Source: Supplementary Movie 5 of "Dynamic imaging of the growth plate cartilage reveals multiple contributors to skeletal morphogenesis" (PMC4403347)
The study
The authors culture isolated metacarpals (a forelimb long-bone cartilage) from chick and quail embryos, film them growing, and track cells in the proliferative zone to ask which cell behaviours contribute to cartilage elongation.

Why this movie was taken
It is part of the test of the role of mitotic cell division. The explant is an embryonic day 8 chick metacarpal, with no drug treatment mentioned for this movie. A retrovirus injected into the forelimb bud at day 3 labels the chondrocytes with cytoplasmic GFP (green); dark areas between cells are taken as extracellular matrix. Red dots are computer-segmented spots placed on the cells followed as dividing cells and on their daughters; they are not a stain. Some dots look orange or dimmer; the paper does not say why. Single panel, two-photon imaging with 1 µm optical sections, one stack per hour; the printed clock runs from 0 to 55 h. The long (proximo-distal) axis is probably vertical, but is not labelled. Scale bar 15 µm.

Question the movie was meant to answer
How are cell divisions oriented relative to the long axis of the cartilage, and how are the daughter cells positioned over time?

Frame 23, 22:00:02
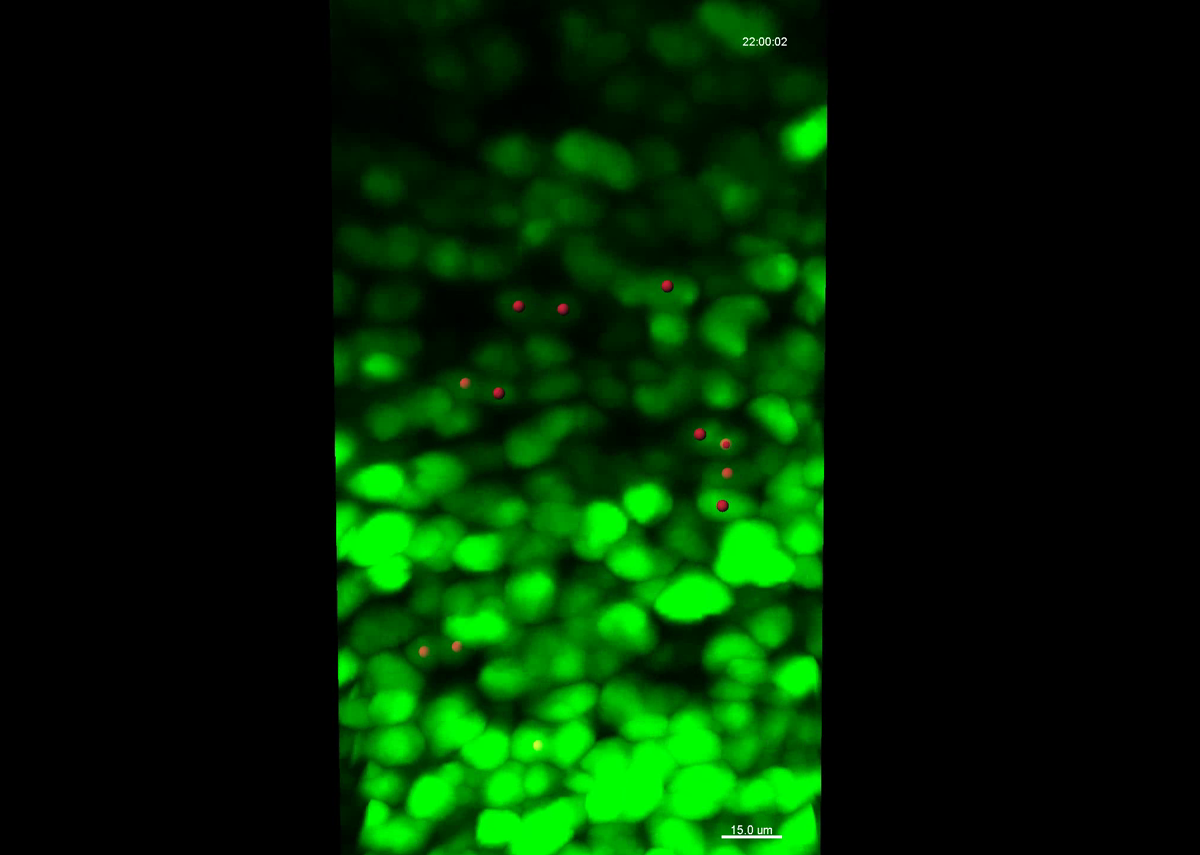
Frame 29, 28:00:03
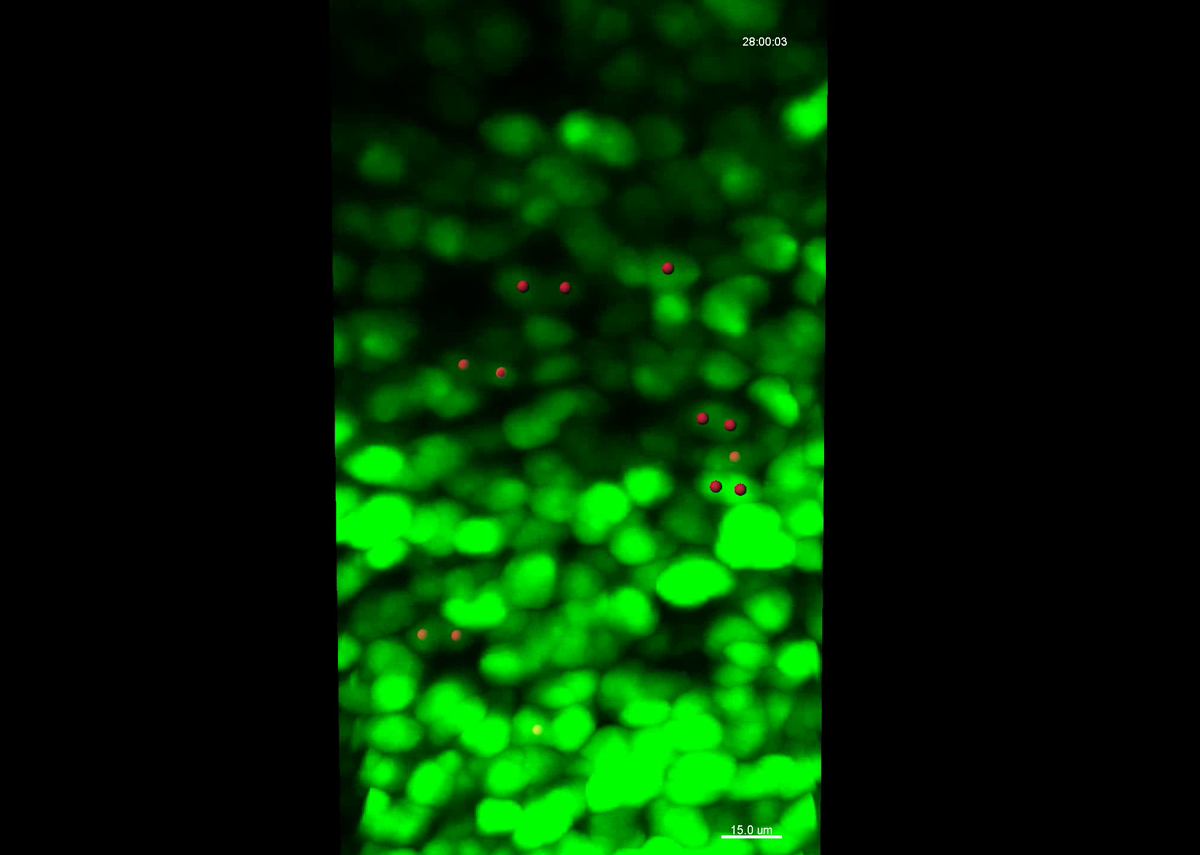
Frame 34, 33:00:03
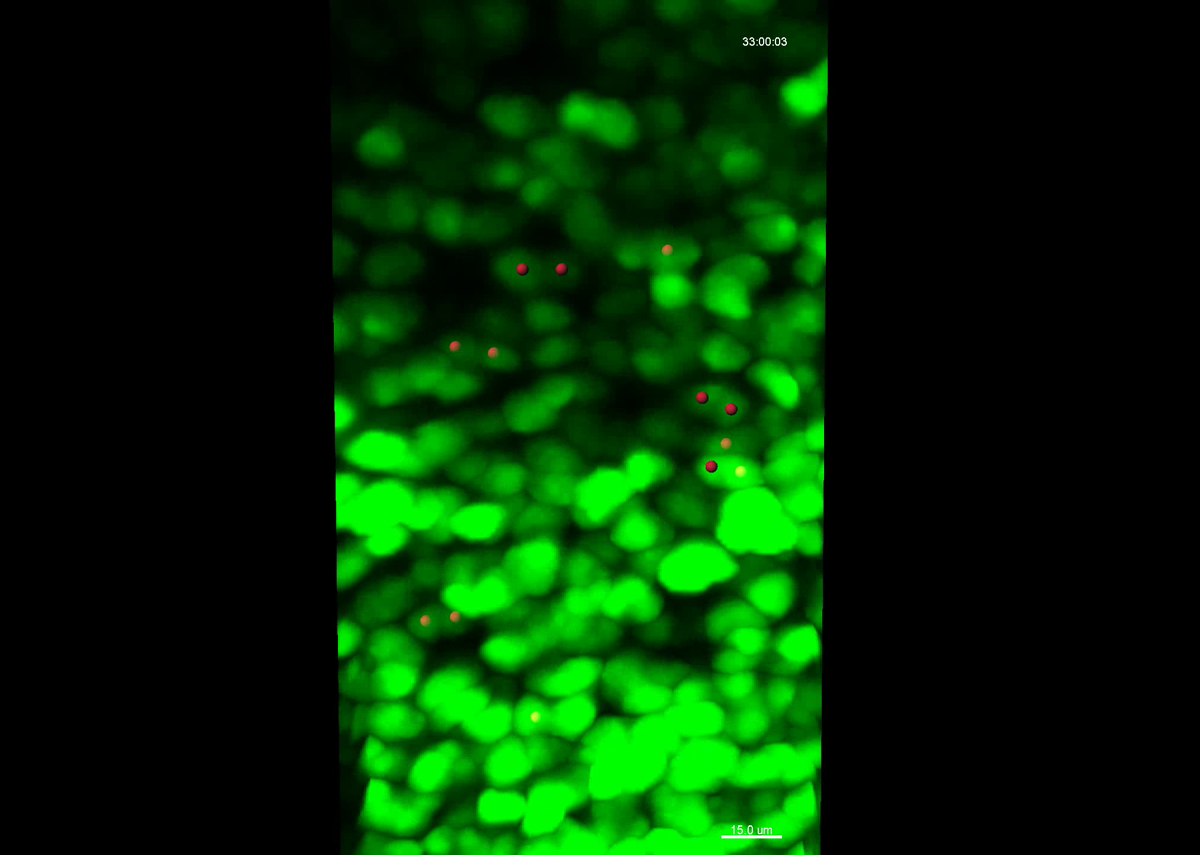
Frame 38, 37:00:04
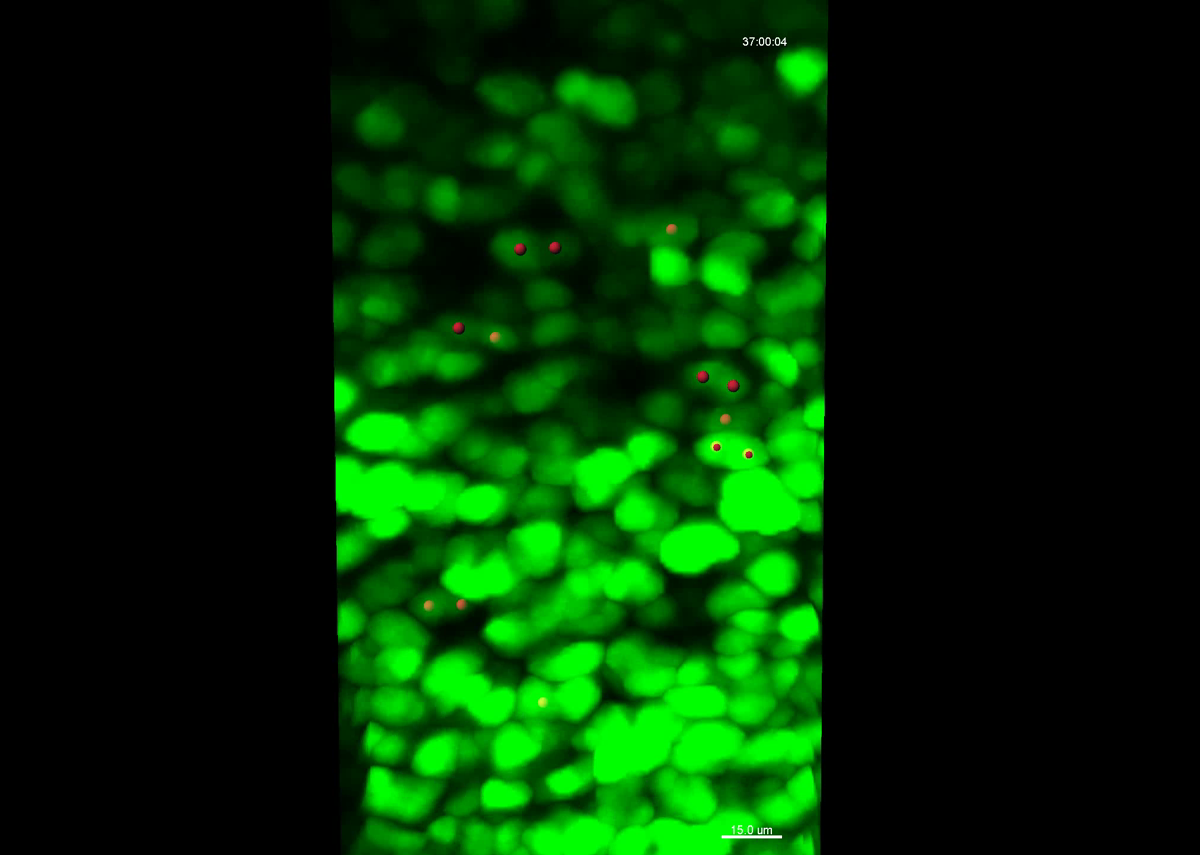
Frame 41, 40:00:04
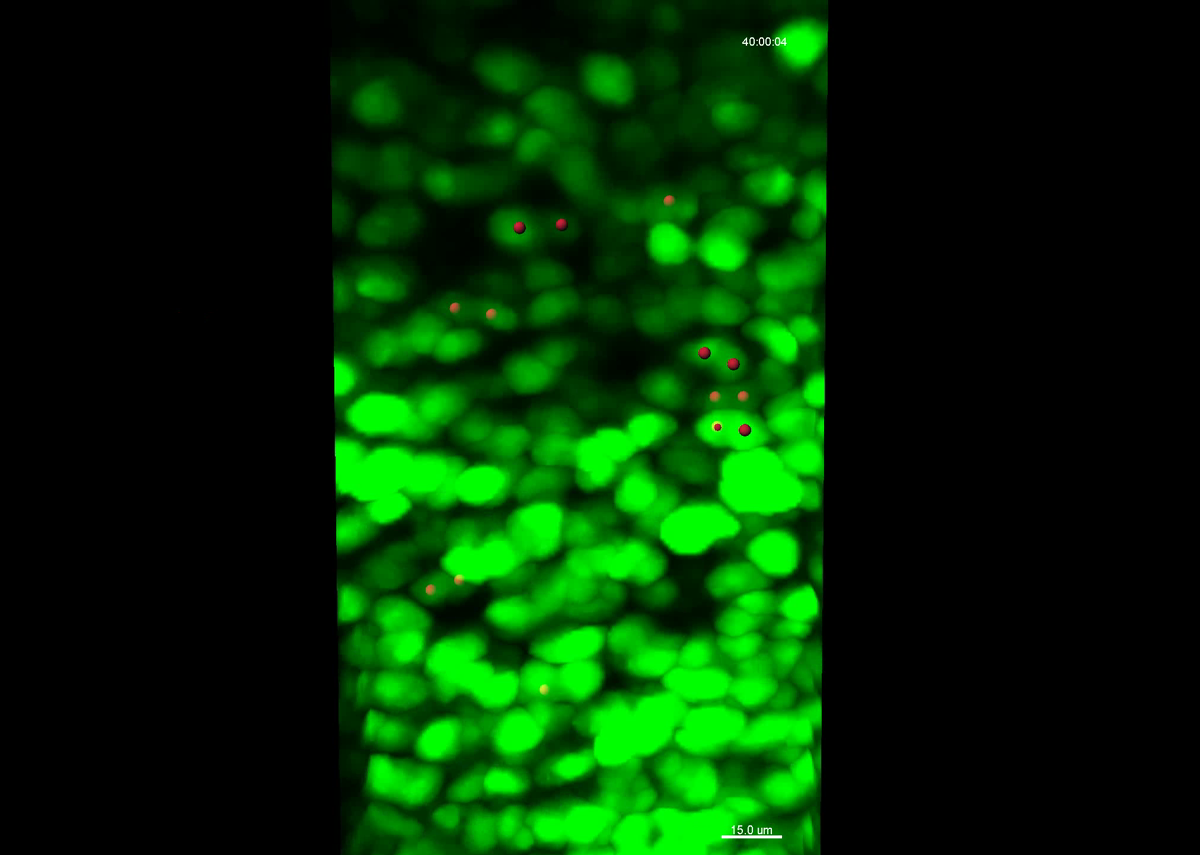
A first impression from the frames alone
The tilted sister pair turns slowly toward the long axis, beyond what tissue stretch predicts. I called this tilt stable, but the frames read as a series suggest a drift: roughly 12-22° (mean near 18°) from 18 to 31 h, mostly 20-25° from 33 to 48 h, and 27-32° in every frame from 51 h on. Passive stretching by about a quarter along the axis would turn an 18° pair only to about 20-21°. The remainder could be slow sister pivoting at a few tenths of a degree per hour. At that pace stacking would need several further days, so a 55 h film would miss it. This weakens my statement that sisters simply hold position.

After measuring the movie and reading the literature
One tilted sister-cell pair slowly tilts further
In a growing piece of chick cartilage, one pair of sister cells tilts about 10 degrees further over 37 hours, more than smooth tissue stretch predicts but no more than many unrelated neighbouring cells do, and the paper already plots this very pair.

The test that would single out sister pivoting went against it. In Movie 3, which shows the same explant with all cells marked, 16 of 55 non-sister neighbour pairs turned at least as much toward the long axis as this sister pair, and the spread runs from about -24° to +25°. GFP flow gives 16-26%. Projection, shared cells and link errors widen these spreads, so the control is imperfect, but nothing marks this pair as special.

The turn itself is real. One of 8 pairs, the top of the short column, goes from 18.1° (18-31 h) through 22.0° (32-48 h) to 27.1° (51-55 h), at 0.29 ± 0.06 °/h over 38 frames. The 18-40 h window alone is not significant. The shift is small: axial offset 2.0 to 3.4 µm at nearly constant lateral offset. With dots inpainted, the GFP outline steepens from about 19° to 26°; flow on GFP overshoots to about 30° with wide error. Of the five pairs followed at least 31 h, two gained 9° or more net tilt, one about 5-6°, one rose and fell back, one did not change.

The turn exceeds smooth stretch. Affine fits predict 15-17° from Movie 3 tracks (bootstrap up to 21°) and 13-20° from GFP flow, against 26°. Axial stretch in this interval is nearer 12-16% than a quarter, although spacing to the next cell below grew 43%, which would give 23°. Only four Movie 3 tracks lie within 70 px, so strain at the pair is poorly sampled. I infer uneven local growth and packing, about 75%; a directed pivot about 20%. No cause was tested, and stacking after several days is extrapolation.

The paper already contains the finding. Supplementary Fig. 4a plots 3D angle against time for all daughter pairs, and its medium-blue 38-point trace is this pair (r=0.999, rms 0.15°). As that angle is 3D, changing depth is not the cause. The text reports significant rearrangement in 10% of dividing cells; the Discussion says four mitotically related cells began rearranging, that rearrangement may be slow, and that filming lasted only 55 h. Figures 2, 3, 4 and Supplementary Figs 4 and 5 were viewed. Later work describes full pivots in the same chick bone and complete or incomplete rotations in mouse.

What is left is a modest caution: a sister pair's turn needs a non-sister control before it is called a pivot. The authors' 472 three-dimensional tracks could supply one. The observation is correct, ordinary and already plotted.

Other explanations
1) Directed or active sister pivot: right direction and known in this tissue, but 1 pair, about 0.3 °/h, never completed, and matched by 16 of 55 non-sister pairs; about 20%.
2) Uniform passive stretch alone: predicts 13-20° from fits, 23° at the most generous local value, not 26°; about 5%.
3) Local uneven shear, crowding or cell enlargement (preferred): non-sister spread is as wide; about 75%, cause not identified.
4) Spot error: jitter about 4° per frame, but the trend is nearly five standard errors and the GFP outline agrees; under 5%.
5) Changing depth of one sister: contradicted by the match of published 3D Θ to the 2D angle; under 3%.
6) Whole-sample rotation: other pairs turn the opposite way; under 3%.

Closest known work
Nearest: PMC4403347 (the source, opened): the same pair plotted and the same slow-rearrangement argument. Left as new: only the strain subtraction and non-sister comparison, which weaken the pivot reading.
PMC5634781 (Li 2017 eLife, opened): E8 chick metacarpal; sister doublets pivot to 70-100° in 7 of 8 pairs, one partial of about 50°; films of 12-16 h, so far faster. Cites the 2015 study for intercalation taking more than 48 h.
PMC10444880 (opened): neonatal mouse fibula, over 300 rotation events per group, normal, incomplete or failed; other species and stage.
PMC11509684 (opened): embryonic mouse clones with mostly incomplete rotations; static images.
PMC6037772 (opened): mouse ulna live imaging, division rate; passages read give no daughter angle over time.

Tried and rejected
Spot-to-spot registration of Movie 3 failed; image registration worked (scale 0.53-0.54), but its spots do not coincide with the followed pairs in the main movie (nearest distances 2-32 px), so it may show another depth section, and only 4 tracks lie within 70 px of the pair: the strain next to the pair itself is poorly sampled. First optical-flow run stopped at 25 frames, redone on a crop. Flow errors reach 4-8 px on the sisters and about 13 px on the dim middle cell. Quail movie too short and noisy. Following pairs beyond 55 h, and a 3D non-sister control, cannot be done with these files.

